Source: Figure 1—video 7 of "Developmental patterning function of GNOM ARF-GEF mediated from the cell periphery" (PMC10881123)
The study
The authors examine where in the cell GNOM (GN), an activator of ARF small GTPases needed for plant developmental patterning, is located and acts, comparing it with its close homologue GNL1 and using mutants, chimeric proteins and the ARF-GEF inhibitor Brefeldin A (BFA).

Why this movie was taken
It is part of the description of GN localization near the cell surface after inhibition. Hypocotyl epidermis of dark-grown (etiolated) Arabidopsis seedlings expressing GN-GFP and VAN3-mRFP (VAN3 is an ARF-GAP, another ARF regulator), each under its own promoter, was treated with 50 µM BFA for 1 hr and imaged by TIRF microscopy, which shows the plasma membrane and the cytosol directly beneath it. Single panel, merged channels: GN-GFP in green; VAN3-mRFP (red channel) apparently shown in magenta. The channels were captured sequentially, 200 ms exposure each. Frames are 1 s apart; the printed clock (apparently min:s) runs from 00:01 to 01:40. Scale bar 10 µm.

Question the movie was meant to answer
How are the GN and VAN3 signals distributed at the cell surface after BFA, how do they behave over time, and do they overlap or not?

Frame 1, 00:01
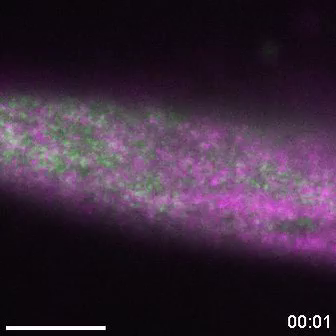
At the outer face of a hypocotyl epidermal cell, two opposing ARF regulators share a thin layer of plasma membrane and adjacent cytosol. GN, an ARF-GEF, promotes the exchange of GDP for GTP that switches ARF on and lets it recruit effectors to membranes; VAN3, an ARF-GAP, promotes GTP hydrolysis and switches it off. From other work, BFA freezes an abortive complex of ARF-GDP with sensitive GEFs such as GN on the membrane (PMC6264874), while Arabidopsis GNL1 is resistant (PMC5853234). The movie asks where inhibited GN sits at the surface, and whether it meets VAN3.

After an hour in BFA, GN is still present near the surface, concentrated in fine, crowded puncta and patches that are densest along one stretch of the cell. VAN3 has its own puncta over a more diffuse signal, which forms broad lengthwise bands farther along the cell, probably a cytosolic pool. The two sets of puncta intermingle, and a few spots show both, but about as many as such crowded layers would give by chance. An elongated zone poor in VAN3 retains weak GN-channel signal, perhaps an organelle displacing cytosol. Uneven TIRF illumination makes regional comparison hard, and one frame cannot show dynamics.

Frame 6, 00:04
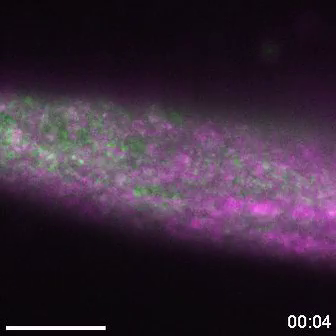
The cytoplasm beneath the membrane is still moving after an hour in BFA, and it rearranges the deeper VAN3 pool within seconds. Between 00:01 and 00:04 VAN3's lengthwise band breaks up into separate masses, the brightest an elongated body 2-3 µm long with no matching GN. The VAN3-poor zone beside it narrows and becomes shallower without closing, which fits cytosol spreading around a body that stays in place, probably by actin-myosin streaming. The compact VAN3 body could be thicker cytosol pressed against the membrane or an endomembrane cluster gathered by BFA; this interval cannot separate them.

GN keeps its regional bias toward the same stretch of the cell, and many of its puncta are held in place for at least a second: nearly half reappear within 0.25 µm in the next frame, against about one in six expected by chance. The others move, exchange, leave the TIRF layer or are lost in noise. GN spots meet VAN3 spots hardly more often than crowding predicts, so mixed spots do not show a shared site, although sequential capture could hide some true pairs among moving structures.

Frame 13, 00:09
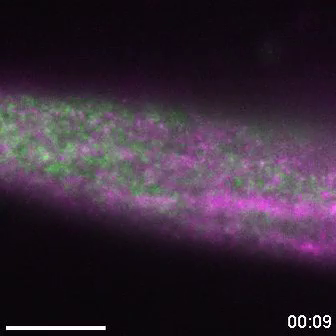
VAN3's deeper pool draws back into a lengthwise band, showing that the cell keeps a lasting cytoplasmic layout while its contents move through it. The compact VAN3 body seen at 00:04 is lost as a distinct object by 00:05. From then to 00:09 the band stays in place while its brightest stretches shift. That speed argues against a stationary BFA-induced cluster and favours cytosol flowing or thickening along a strand, though streaming could also have carried a cluster away. When focus slips at 00:07-00:08, the puncta of both proteins blur while VAN3's band becomes smooth and sharply outlined, which supports its lying deeper than the punctate layer.

The VAN3-poor zone beside it is deep again by 00:05 and persists, as a vacuole or other large body held between two strands would be if cytosol briefly spread over it.

GN remains enriched along the same stretch of the cell and does not build up in VAN3's band. Its puncta sharpen again by 00:09, so the blur is not detachment and rebinding. GN and VAN3 spots intermingle without pairing more than crowding predicts.

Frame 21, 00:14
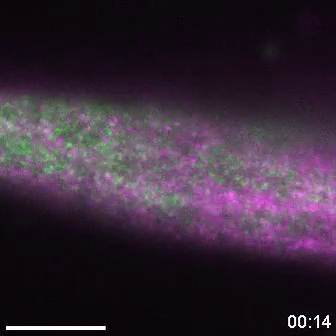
The cell keeps the same arrangement while its contents keep shifting: GN stays enriched in one stretch of the cortex, and VAN3's deeper pool stays in its lengthwise band. The band loosens from a fairly continuous strip at 00:09 into a broader, patchy one by 00:14, consistent with cytosol flowing along a lasting strand. A second VAN3 mass near the cell's edge spreads by 00:11 and is elongated at 00:13, but remains in place.

The VAN3-poor zone between them narrows without closing, and both proteins have faint puncta across it. This suggests a thin punctate layer at the membrane lying over a body that excludes cytosol, probably the vacuole. GN's weak match to the band may mean little GN is cytosolic there, although the longer-wavelength excitation for mRFP also probes slightly deeper.

Nearly half of the GN spots still recur in place from one second to the next and the rest do not, so the layer turns over on a scale of seconds rather than reshuffling wholesale. Their pairing with VAN3 stays close to chance, and no large GN aggregate forms in this layer.

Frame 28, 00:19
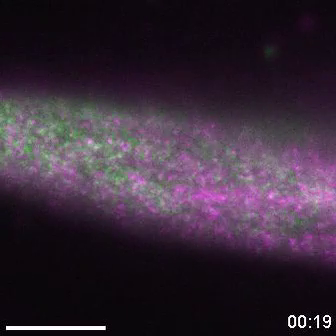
VAN3's deeper pool keeps condensing and dispersing along its lengthwise band, as cytosol streaming through a lasting strand would. The band is fairly even at 00:17, holds a compact bright mass by 00:18, and by 00:19 shows a streak about 3 µm long in nearly the same place, with the rest split into patches. This repeats the short-lived body of 00:04, so a passing thickening of cytosol is the likelier reading than a stable BFA-induced cluster, though moving endomembranes remain possible. The band itself is not fixed: by 00:19 its centre line lies about 1 µm farther from the nearer cell edge than at the start, so the strand probably creeps sideways. The VAN3 mass at the cell's edge breaks into smaller spots by 00:19, while the VAN3-poor zone stays recognisable and is crossed by puncta of both proteins.

GN keeps its regional enrichment as fine puncta, with no sign of being lost from the surface or gathering into large bodies here. Coincidence with VAN3 spots exceeds chance only slightly. Spots look drawn out at 00:18 and round again at 00:19, probably from brief movement or defocus rather than tubule formation.

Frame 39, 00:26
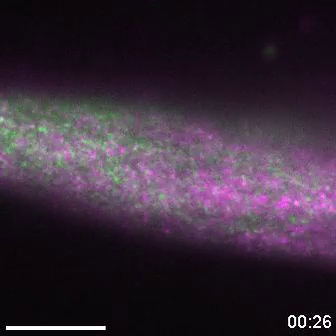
VAN3's deeper pool now holds a dense focus at one place in its band for several seconds, longer than streaming cytosol alone would easily explain. The streak seen at 00:19 broadens at 00:20, becomes a compact body at 00:21-00:22, spreads again at 00:23 and shrinks to a small focus by 00:25, all within about 1 µm. By 00:26 it has dispersed into a patchy area, while the brightest VAN3 spots lie farther along the band. My earlier preference for a passing thickening was therefore too firm: a tethered, deforming endomembrane cluster, or a spot where the strand repeatedly presses toward the membrane, fits equally well. The jump in brightness does not show that VAN3 travelled there.

GN shows no comparable accumulation at this focus, so the structure is not an obvious shared compartment. GN stays enriched in its usual stretch as fine puncta, some also carrying VAN3, and the VAN3-poor zone persists with GN spots across it.

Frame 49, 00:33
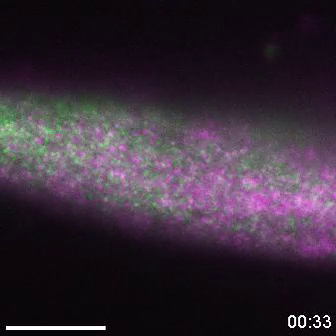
VAN3's deeper pool gathers into a lengthwise streak and then loosens within its band, as cytosol would when it thickens or presses toward the membrane along a strand. The patches of 00:26 join by 00:27-00:28 into a streak several micrometres long, which is uneven by 00:29 and has spread into a broad, patchy band by 00:33. This extended shape, with no compact body reforming, tips the balance back toward cytosol in a strand, although elongated endomembranes remain possible. The VAN3-poor zone is clearest while the streak is tight and partly fills as the band spreads.

GN forms no matching streak, so its inhibited pool does not follow this VAN3-rich material. In GN's enriched stretch, many discrete VAN3 puncta stand out at 00:33 between GN spots. Spots that show both are barely more common than crowding predicts, which favours separate membrane sites packed close together over a shared compartment, although sequential capture still limits that reading.

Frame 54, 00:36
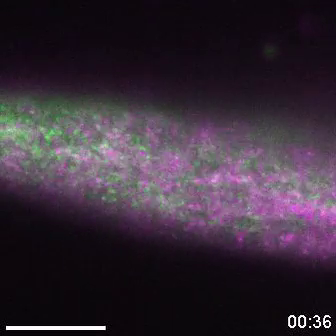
VAN3's deeper material splits into two lengthwise tracts, suggesting that cytoplasm runs beneath this membrane in more than one path. Beside the main band, a small VAN3 spot present at 00:33 gives way by 00:34 to a bright body about 2 µm long. It dims at 00:35, and by 00:36 a row of spots several micrometres long lies along the same line. Meanwhile the band's nearer part fades and its brightest stretch lies farther along the cell. The brief compact body weakens the lean toward plain cytosol at 00:33: endomembranes carried along a strand, probably on actin, fit as well, although no single body can be tracked between frames.

GN shows no comparable body or row. It keeps its regional enrichment and scattered puncta, including in the persisting VAN3-poor zone, while the VAN3 mass at the cell's edge breaks into smaller spots. GN and VAN3 spots coincide here no more often than chance.

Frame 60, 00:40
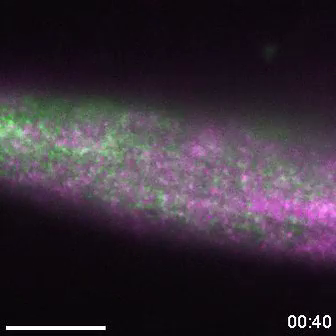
The cytoplasm under this membrane returns to a single main VAN3 path, so the second tract seen at 00:36 was short-lived. Its row of spots loses continuity by 00:37, while VAN3 in the main band tightens by 00:38 and is brightest farther along the cell. At 00:40 the band again includes a broad mass about 3 µm long. The path itself is moving: its centre line has drifted about 1 µm toward the nearer cell edge since the low-twenties seconds, so cytosol, possibly carrying endomembranes, runs through a strand that slides sideways; no net direction of flow along it can be read. At least one VAN3-rich spot beside the band, with some GN signal, recurs in nearly the same place from 00:38 to 00:40 and is probably held at or near the membrane, though its identity across frames is not certain.

GN stays enriched in its usual stretch and forms no matching band. By 00:40 a GN-rich cluster about 1 µm across has appeared in that stretch. Only GN blurs at 00:37-00:39, so its ring-like spots at 00:39 probably reflect defocus rather than BFA-induced vesicles.

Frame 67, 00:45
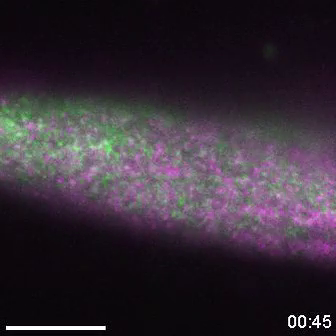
VAN3's strand begins to leave its old line. The broad mass of 00:40 breaks into patches by 00:41, a bright streak returns farther along the band at 00:43, and by 00:45 VAN3 on the original line has thinned while it rises in the VAN3-poor zone next to the cell's edge. This fits cytoplasm shifting sideways beneath the membrane rather than VAN3 steadily detaching from it. A compact VAN3 body near the cell's edge at 00:44 is brief.

On the band's other flank, a VAN3-poor patch 2-3 µm across is clear at 00:42 and indistinct by 00:45. VAN3 there is about 20% below the cell average while GN is at its average, so an organelle probably displaces VAN3-containing cytosol beneath unchanged membrane GN.

In GN's usual stretch, the cluster that appeared by 00:40 strengthens to nearly 1.8 times the cell's mean GN by 00:44 and holds its place, with VAN3 there about average. Some inhibited GN thus gathers at a site without VAN3 gathering too. Elsewhere, GN-dominated and VAN3-dominated puncta lie side by side, and mixed ones only slightly exceed chance.

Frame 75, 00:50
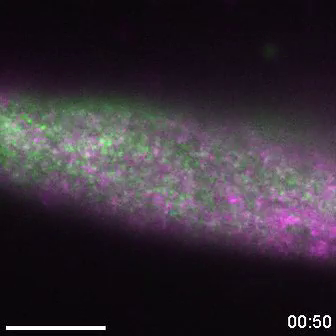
VAN3's strand completes its sideways move into what had been the VAN3-poor zone, so the body that excluded cytosol there has been covered or displaced. By 00:49-00:50 the band's centre line lies about 2 µm nearer the cell's edge than in the low-twenties seconds. VAN3 is broad and diffuse at 00:47-00:48, spreading over much of the zone, and by 00:50 its brightest material has condensed into an uneven mass 2-3 µm long on the new line. A small pocket is all that remains of the zone. A separate compact VAN3 spot on the band's other flank at 00:50 could be an endomembrane body, but it cannot be traced back reliably.

GN does not build up with either VAN3 structure. At 00:48 a VAN3-poor patch about 2 µm across holds GN at the cell's average level, and it is less distinct by 00:49; this again fits membrane GN unmasked by local loss of VAN3. The GN-rich cluster in GN's usual stretch persists, while GN and VAN3 spots in general coincide about as often as chance allows.

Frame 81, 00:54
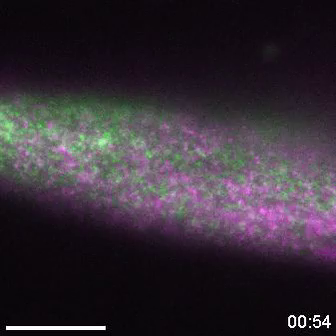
VAN3's deeper pool spreads back out along its new line near the cell's edge, as cytoplasm moving through a strand would. The dense mass of 00:50 loosens by 00:51 into a thin streak running several micrometres along the band. VAN3 then fills a broader band by 00:52, brightens briefly farther along at 00:53, and is patchy by 00:54. The small VAN3-poor pocket and the compact flanking spot seen at 00:50 are not recognisable at 00:51, so both were transient.

GN behaves differently. In its enriched stretch, the GN-rich cluster about 1 µm across that appeared by 00:40 is still there, at about 1.8 times the cell's mean GN but with only slightly raised VAN3, and it shifts by just a few tenths of a micrometre. Some inhibited GN is therefore held at or near the membrane for more than ten seconds, although individual molecules may still exchange. On the band's other flank, a patch 2-3 µm across at 00:52 and 00:54 is short of VAN3 by about a fifth with average GN, so an organelle probably displaces VAN3-containing cytosol there.

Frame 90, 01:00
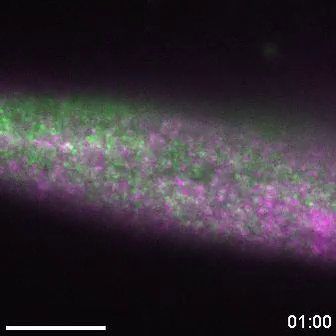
VAN3's deeper pool gathers at the far end of its band and stays denser there for several seconds, so cytoplasm probably slows or thickens there, or endomembranes lodge. VAN3 is diffuse along the band at 00:55-00:56, forms a streak by 00:57 and a compact mass by 00:58, loosens at 00:59, and is again a mass 2-3 µm across at 01:00. GN does not build up with it, so this is not an obvious shared BFA compartment.

In GN's enriched stretch, the held cluster stays compact to about 00:56, then loosens into a broader patch that slides nearly 1 µm by 01:00. It thus lasted about 16 seconds, far longer than most puncta but not permanently. At 01:00 a line several micrometres long, VAN3-rich with some GN, crosses this stretch; it may be a cytoplasmic strand touching the membrane, but one frame cannot show that. A small VAN3-poor pocket with average GN also appears at 01:00, probably a passing organelle beneath membrane GN. Among single puncta, coincidence of the two proteins stays close to chance.

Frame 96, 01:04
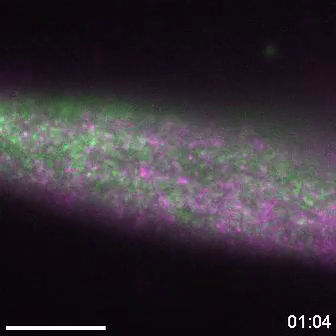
The cytoplasm beneath the membrane redistributes again: VAN3's dense mass at the far end of its band shrinks by 01:01 and has spread by 01:02. It brightens there only moderately at 01:03 and is diffuse by 01:04. Gathering and dispersal within about seven seconds fits passing cytosol or endomembranes better than lasting lodgement. The VAN3-rich line crossing GN's enriched stretch is already gone at 01:01, so if it was a strand, it touched the membrane only briefly.

The VAN3-poor zone, now on the side of the band away from the nearer cell edge, is clearest from 01:01 to 01:03, as a lengthwise tract with GN signal, and partly fills as VAN3 spreads by 01:04. A patch about 2 µm across in that region stands out at 01:03 and fades by 01:04, with VAN3 low and GN near average, again probably membrane GN over a passing organelle.

GN stays in its usual stretch without large aggregates, its puncta softened from 01:01 by a slight loss of focus. VAN3-dominated spots lie among GN-rich ones, and mixed spots remain near the number expected by chance.

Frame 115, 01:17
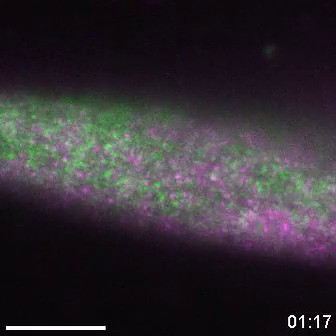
The cytoplasm beneath the far part of the cell keeps regathering VAN3 within one stretch of the strand, which suggests that this stretch is lastingly thick or hugs the membrane while its contents turn over. VAN3 builds up there at 01:06, tightens into a streak 2-3 µm long by 01:08, spreads out at 01:10, and is repeatedly dense from 01:11 to 01:17. At its near margin at 01:17 some GN signal mixes in, but GN builds no matching mass.

Beside this stretch, away from the nearer cell edge, a GN-dominated patch 2-3 µm across is recognisable from about 01:08 to 01:17, changing outline but not neighbourhood. GN there is no higher than it was in the movie's first half; what has changed is VAN3, which has fallen from above the cell average to below it since the strand moved away. Loss of VAN3-containing cytosol, perhaps over a stationary vacuole, therefore explains the patch better than a passing organelle or new GN recruitment.

Nearer GN's usual stretch, discrete GN puncta are prominent by 01:17, helped by sharper focus. VAN3-dominated puncta lie between them, and mixed spots barely exceed chance, so inhibited GN stays punctate and largely separate from VAN3 puncta.

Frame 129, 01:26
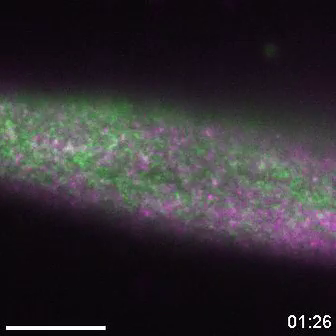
VAN3's deeper pool spreads from one dense site into a longer band along the cell's flank, so cytoplasm near the membrane is still being redistributed. The mass of 01:17 breaks up by 01:18. VAN3 then spreads diffusely over several micrometres of mid-cell at 01:20, and this patch is no longer distinct by 01:21. From 01:23 to 01:25 VAN3 rebuilds along the flank, and at 01:26 it remains a broad, patchy band without the earlier compact mass. The single regathering site I proposed at 01:17 now looks too local: contents probably shift along a whole strand. A second VAN3 line about 4 µm long forms inside GN's usual stretch at 01:24-01:26, probably another strand nearing the membrane.

As VAN3 withdraws from mid-cell, a lengthwise VAN3-poor zone with weak GN signal reappears by 01:25-01:26. The GN-dominated patch beside the far site remains recognisable, with VAN3 still low there, favouring a stationary vacuole over a passing organelle.

In GN's usual stretch, a GN-rich cluster 1-2 µm across stays in nearly the same place from about 01:18 and is strongest at 01:20-01:23, at about 1.6 times the cell's mean GN with near-average VAN3. Shared spots stay close to chance.

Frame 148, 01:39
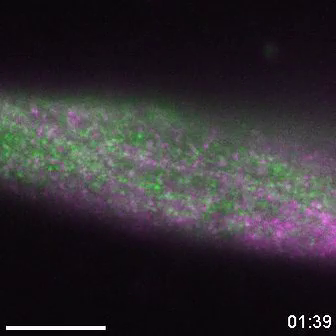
A second strand of VAN3-rich cytoplasm briefly reaches the membrane inside GN's usual stretch, showing that VAN3's deeper pool is not confined to the far part of the cell. At 01:27-01:28 it forms a lengthwise line about 6 µm long that holds the brightest VAN3 in the cell, beside and partly over the GN-rich cluster, and it has broken up by 01:30. Along the flank, VAN3 is weaker and more even at 01:28, diffuse at 01:33, gathered into streaks at 01:35-01:37, and a broad dense mass toward the far end by 01:39. Contents therefore shift along a strand, part of which repeatedly thickens or hugs the membrane.

The GN-rich cluster of 01:26 fades into scattered puncta. Nearer mid-cell a new GN-rich cluster grows from about 01:33, to about 1.3 times the cell's mean GN by 01:39, while VAN3 there is some 15-25% low. GN itself rises, so unmasking alone does not explain it. The GN-dominated patch beside the far site stays put.

After BFA, GN thus remains near the surface in puncta and slowly changing clusters that coincide with VAN3 puncta little more than chance.

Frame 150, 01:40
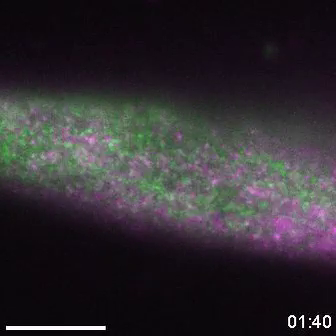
VAN3's deeper pool starts to break up again within a second. The broad mass of 01:39 splits into separate bodies at 01:40, including a rounded one just under 2 µm across and a streak about 2 µm long toward mid-cell. Shapes this discrete suggest that some of the material is endomembrane carried in the strand, rather than cytosol alone, but one frame cannot establish that. GN builds up with neither body.

Beside the streak, a VAN3-poor pocket 2-3 µm across now holds smooth GN-channel signal at about the cell's average, probably membrane GN over something that displaces cytosol. The GN-rich clusters at mid-cell and on the band's other flank keep their places. In GN's usual stretch, a short row of VAN3-rich spots appears, some of them mixed with GN.

The movie ends with inhibited GN still near the surface and punctate, without large aggregates in this layer, and meeting VAN3 puncta about as often as crowding predicts. This cell has no untreated stage, but in the study's companion movies GN forms sparse, well-separated spots in a mock-treated hypocotyl and a more crowded layer after BFA, so the crowding seen here is probably partly a BFA effect.

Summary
ARF GTPases are switched on by GEFs such as GN and off by GAPs such as VAN3. From other work, BFA freezes ARF-GDP with sensitive GEFs in an abortive complex on the membrane (PMC6264874). After an hour in BFA, GN here remains near the surface of a hypocotyl epidermal cell from 00:01 to 01:40, as crowded puncta densest along one stretch. Nearly half of them reappear in place a second later (about 17% expected by chance), and GN-rich clusters 1-2 µm across hold for longer (00:40-00:56, about 01:18-01:26, 01:33-01:40).

VAN3 has less persistent puncta in the same layer, plus deeper material in a lengthwise band. That material condenses, spreads and re-forms within seconds (00:19, 00:50, 01:17, 01:39), probably as cytosol, perhaps carrying endomembranes, in a strand; no net flow direction is readable. The strand also moves sideways, about 2 µm toward the nearer cell edge between roughly 00:25 and 00:55, covering one VAN3-poor zone and leaving VAN3 lower on its other flank. VAN3 falls by about 15-20% in every part of the cell by the end, probably largely mRFP bleaching, while GN does not fall below its starting level.

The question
The movie answers most of this. Distribution: both proteins are punctate near the surface after BFA, GN forms no large aggregates in this layer, and VAN3 also has a broader, deeper pool that GN does not follow (00:19, 01:17). Overlap: despite mixed spots, only about 16% of GN puncta have a VAN3 punctum within 0.25 µm, against about 14% expected from crowding, so the two are largely separate; sequential capture could hide some moving pairs. Behaviour: GN sites are more persistent than VAN3's, and some last many seconds, but one frame per second leaves short lifetimes and molecular exchange unknown. The companion mock movie shows sparser, well-separated GN spots than the BFA ones, which suggests that BFA crowds GN at the surface, though from one movie each and with display scaling unknown.

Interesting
1. GN gathers in clusters that stay nearly in place for many seconds while VAN3 there is near or below average (00:44, 01:22, 01:39). Inhibited GN may be held at particular membrane sites. Confidence is good that the clusters persist and low about what holds them. Single-molecule tracking or photobleaching, with and without BFA, would test it.

2. VAN3's deeper band and compact bodies lack matching GN (00:04, 00:21-00:25, 01:40). VAN3 may have a larger cytosolic or endomembrane pool than inhibited GN. Confidence is moderate that the pools differ and low about their identity; deeper mRFP excitation may contribute. Swapping the fluorophores, adding free cytosolic and endosomal markers, and blocking actin would help.

3. A GN-dominated patch beside the far end of VAN3's band stays put from about 01:08 to the end. Its GN is about what it was earlier in that place, while VAN3 dropped below the cell average after the strand moved away, so lost cytosol, perhaps over a vacuole, is the likelier cause. Confidence is moderate. A tonoplast marker and simultaneous two-camera TIRF would test it.

